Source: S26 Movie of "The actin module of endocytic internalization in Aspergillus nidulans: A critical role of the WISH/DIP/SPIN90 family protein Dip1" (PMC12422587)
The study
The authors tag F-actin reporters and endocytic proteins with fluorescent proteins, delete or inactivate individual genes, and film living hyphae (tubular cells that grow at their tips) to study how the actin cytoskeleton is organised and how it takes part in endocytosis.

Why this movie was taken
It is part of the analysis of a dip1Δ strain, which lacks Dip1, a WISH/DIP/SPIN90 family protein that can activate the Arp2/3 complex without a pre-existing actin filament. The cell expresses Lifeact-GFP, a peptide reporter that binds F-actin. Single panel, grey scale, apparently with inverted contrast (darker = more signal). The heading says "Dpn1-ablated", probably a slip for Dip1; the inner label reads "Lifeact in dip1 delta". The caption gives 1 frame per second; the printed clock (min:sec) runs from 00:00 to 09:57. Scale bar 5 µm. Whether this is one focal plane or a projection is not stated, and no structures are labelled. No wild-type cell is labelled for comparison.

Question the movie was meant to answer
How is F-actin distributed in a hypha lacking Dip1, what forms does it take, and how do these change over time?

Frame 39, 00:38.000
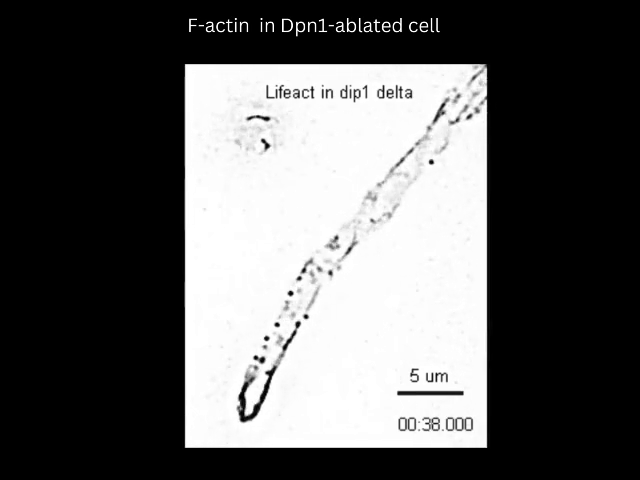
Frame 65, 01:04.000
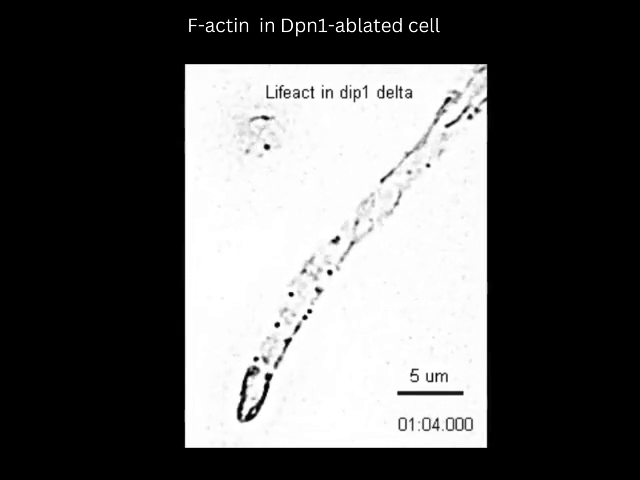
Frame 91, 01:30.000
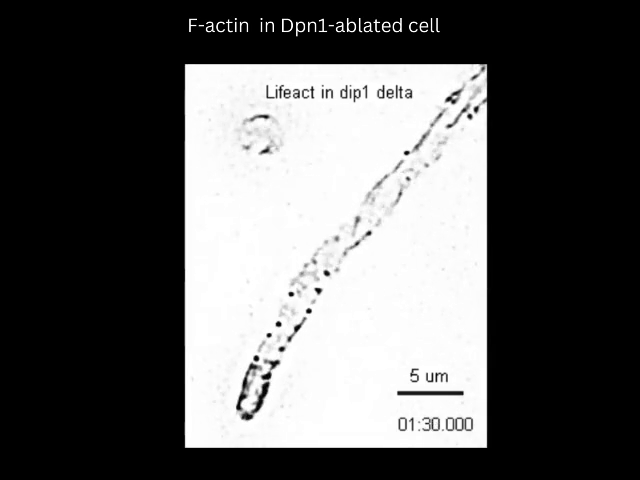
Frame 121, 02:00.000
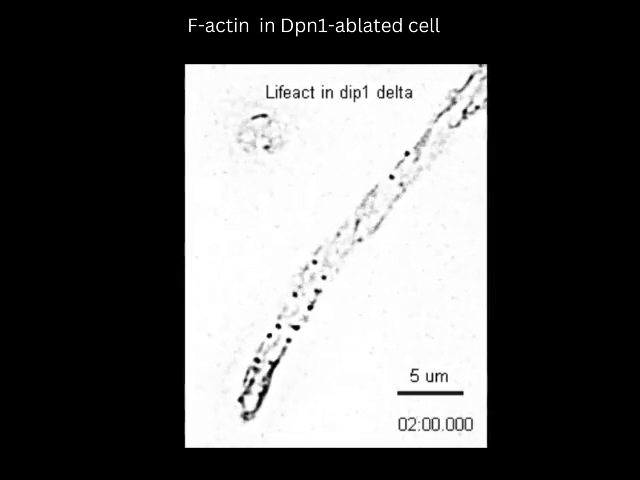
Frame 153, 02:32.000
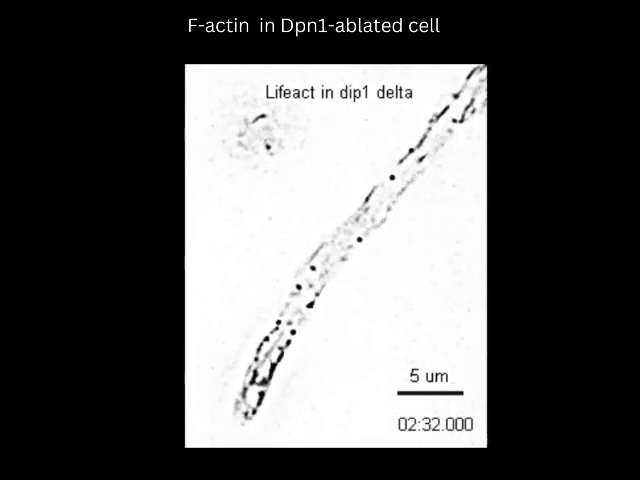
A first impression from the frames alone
Puncta seem to arise preferentially at the tipward end of cables. Seen across the notes: where a punctum is born beside a streak, its position is most often at the forward end (about 00:51, 01:30, 01:35, 03:17, 04:21, 07:48, and again ahead of the thickening rear cable at 09:46-09:57). Rear-end cases exist (about 01:00) but are fewer. The notes treat these only as cable-derived seeding and do not consider the polarity. Inference: without Dip1, a particular filament end, such as a formin-released or freshly severed barbed end, may be the favoured seed for Arp2/3. Equally, bundles may just fragment at the front. If real, the bias is more informative than simple proximity.

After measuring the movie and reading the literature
No clear front-end bias for new actin dots
In one fungal cell lacking the actin starter Dip1, new actin dots that appeared at a cable end did so at the tip-facing end in 9 of 16 blind-scored cases, so the strong front-end preference suggested at first is not seen, although a mild one cannot be ruled out.

First, what could not be tested: there is no Arp2/3 or fimbrin marker, so true patches and cable fragments cannot be separated, and only one main cell and two comparison cells were measured. The seeding mechanism is untested here.

Hyphae make round actin patches, where endocytosis happens, and long cables. Arp2/3 normally needs an existing filament to start a patch; Dip1 can start one without it. The first reader thought that without Dip1 new dots arise mostly at the tip-facing end of cables.

I straightened the hypha, tracked dots and kept 53 clean births. The 09:46 example is genuine. The general claim is not confirmed. Actin behind a birth site was no stronger than actin ahead (26-30 of 53 positive, p 0.49-0.97). Blind eye scoring gave 9 front, 7 rear, and 37 along a cable or away from any. Threshold sorting ranged from 3:8 to 11:6 front to rear, none significant. In a relaxed set of 81 births, fronts never outnumbered rears. A second dip1Δ cell (42 births) and a wild-type cell (55 births) showed no significant bias.

Some evidence goes the other way. The blind count leans front. Sham points often lean rearward, so at some settings the births lean front relative to them, in this cell (19:19 against 12.3:20.4) and in wild type (10:8 against 6.2:11.4). These are the most favourable of many overlapping settings. The relaxed set could probably reveal a 75:25 bias but not a mild one; the 16 eye-scored ends could not reliably reveal either. A strong bias is therefore unlikely and a mild one remains open.

Cable signal at birth sites stayed within the random-time range, so proximity itself is not demonstrated in this cell. The likely source of the first impression is that clean front-end cases stand out among many cables (inference). Some dots come from a streak beading along its length.

The source paper reports patches forming along cables and, in dip1Δ, some captured by a growing end pointing away from the tip (S9E Fig). It argues against formin as seed: patches cycle in sepA1 dip1Δ cells without cables (Fig 16). It leaves cofilin-severed filaments open. I found no polarity count there.

A caution: patch lifetime, worm speed and growth fit the paper better at 5 frames per second than at the printed 1. The clock may be wrong, or the cell slow.

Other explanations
1. Real but mild front bias (under about 2:1). For: blind count 9:7; 11:6 at one setting; front counts above shams at several settings in this cell and in S7. Against: none is significant, the settings overlap, and others lean rear (5:12; 4:10 in S7). Probability 0.15.
2. Cables break into beads, giving dots at their ends. For: streak beading at 01:00-01:35; the paper describes cable severing (Fig 4E). Against as a source of polarity: the beads form along the streak. It may contribute to some births; Lifeact alone cannot separate fragments from true patches.
3. Formin-released barbed ends seed patches. Against: no polarity shown here; patches form and cycle in sepA1 dip1Δ cells without cables or worms (Fig 16D,E). The authors note sepA1 is not a null allele. Probability under 0.05 as the main source.
4. Sharpening: pale halos around bright dots may exaggerate the gap between a dot and a cable end. It affects how separate a dot looks, not which side it is on (inference).

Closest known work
Nearest opened: PMC12422587 (source): same strain and reporter; patches associate with cables and some are captured at a growing end (S9E); no end-polarity count. What is left as new is only a null polarity count in one cell, with two small comparisons.
PMC7707826 (opened, passages): fission yeast dip1Δ starts fewer patches, which then assemble rapidly; no cable-end polarity in those passages.
PMC4860496, PMC13715591, PMC9252579 (abstracts only): A. nidulans actin cables; Ldb17, the budding yeast Dip1 homologue; modelled severing near barbed ends. None of these abstracts covers patch birth at cable ends.

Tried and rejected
Tested several windows around birth, distances and thresholds; strict and relaxed birth sets; same-site random-time shams; one blind eye-scoring round by one scorer. No setting gave a significant bias from 50:50. A formal test of each setting against its own sham proportion was not run; rough hand estimates are given in the details. Random positions at the same time were not used as a null. Frame 500/501 is the only near-identical pair.
Side finding, inferred: the S26 clock may be about five times too slow. At 1 fps patches last about 115 s, three worms move 0.03-0.05 µm/s and the tip grows about 0.05 µm/min; at 5 fps about 23 s, 0.14-0.26 µm/s and 0.23 µm/min, nearer the paper's 23 s, about 0.4 µm/s (wild type, Fig 4F) and roughly 0.38 µm/min (S9C, read by eye). Against: the caption also says 1 fps, and a slow or stressed cell is possible. Polarity counts do not depend on it, though the before-birth windows would be shorter in real time.

